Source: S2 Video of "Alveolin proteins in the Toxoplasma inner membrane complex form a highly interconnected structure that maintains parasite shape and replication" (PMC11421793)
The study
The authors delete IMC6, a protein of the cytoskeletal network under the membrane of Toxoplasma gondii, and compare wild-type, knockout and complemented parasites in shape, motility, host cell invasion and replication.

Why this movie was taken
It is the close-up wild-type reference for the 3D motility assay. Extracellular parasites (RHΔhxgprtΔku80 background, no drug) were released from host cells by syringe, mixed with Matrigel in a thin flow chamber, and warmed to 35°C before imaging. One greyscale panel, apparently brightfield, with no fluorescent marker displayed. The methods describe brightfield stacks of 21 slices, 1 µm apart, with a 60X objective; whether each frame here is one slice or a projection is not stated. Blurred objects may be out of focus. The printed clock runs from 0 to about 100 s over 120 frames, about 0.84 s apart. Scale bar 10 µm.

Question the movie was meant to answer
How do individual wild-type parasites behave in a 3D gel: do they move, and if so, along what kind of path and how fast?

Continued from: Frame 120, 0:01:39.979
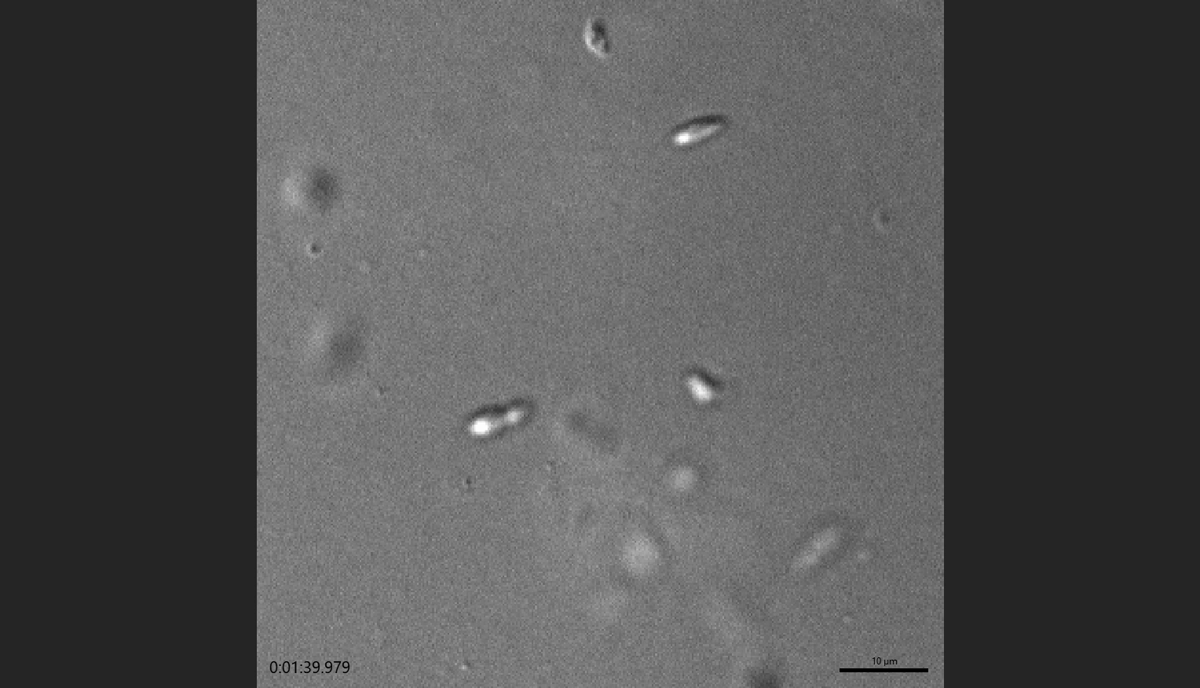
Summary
Toxoplasma tachyzoites have no locomotory cilia or flagella. From other work, secreted adhesins grip the matrix and myosin A, anchored in the inner membrane complex, moves actin and the linked adhesins rearward, driving the cell forward. The pellicle must hold the crescent shape yet yield where the cell narrows to pass a ring of matrix attachment (PMC9839348).

In the first seconds nearly all parasites rest, except one leaving at the lower right edge; the paper's wider view of the same field shows it gliding about 9 µm by 10 s and then stopping. The upper left body moves at about 11–12.6 s. The central crescent shifts slightly at 12.6 s, then bends and glides tip first, ending about 20 µm from its start. Its width steps abruptly at 19–23 s, and from about 29 to 34.5 s it slides past a notch fixed in the gel. It slows after 39 s and pushes a knob through a neck by 52 s. From 59 s to the end it stays in two lobes, creeping by about half a micrometre.

A second parasite, to its right, moves at 36–52 s, restarts after 60 s and glides into focus by 73 s. It develops a brief waist at 79–81.5 s, loses it by about 84 s, and then only draws in its rear. The two shorter in-focus cells never glide.

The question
The movie answers this partly. Some wild-type parasites clearly move: the central cell (14.3 versus 52.1 s) and the one to its right (52.1 versus 77.3 s), while neighbours and gel specks stay put. They move in bouts, along bent paths that, at least for the right-hand cell, change depth. Projected speed peaks near 1 µm/s in the central cell and a little higher in the one leaving at the edge. The central cell averages only about 0.4 µm/s net from 12.6 to 59 s, and everything has mostly paused by 100 s. These values are near the published mean of about 0.6 µm/s for wild-type tachyzoites in Matrigel (PMC3906025). Alternating bends are compatible with a corkscrew, but no full helical turn is resolved. Unmeasured depth makes these speeds minimum estimates, and so few cells cannot give a reliable motile fraction.

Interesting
First, the central cell passes one fixed notch within about six seconds but then stays two-lobed from 59 to 100 s around a nearly fixed neck. In other work such constrictions are seen in all wild-type tachyzoites that move a body length, and not in parasites lacking the adhesin MIC2 (PMC9839348). A ring of attachment is therefore more likely than a gel pore. I am fairly confident of a constriction, but not of why this one slowed the cell; the nucleus may be blocking passage or the motor may have paused. Labelling the nucleus and surface adhesins, and tracking fluorescent beads in the gel, would separate these explanations.

Second, the right-hand cell loses its waist within seconds, its front widening as its rear thins around a nearly fixed spot. This suggests that the wild-type pellicle deforms and recovers elastically. Confidence is moderate, because tilting could add to it. Volumetric imaging of a labelled inner membrane complex, in wild-type and IMC6 knockout cells, would test it.

Third, the upper left body turns repeatedly at 67–86 s with little sideways travel. It may be corkscrewing along the depth axis or spinning while its adhesion fails to produce advance. Confidence is low because it is defocused. Fast 3D tracking with an apical marker would show which, and a calcium reporter could show whether bouts and pauses follow calcium signals.

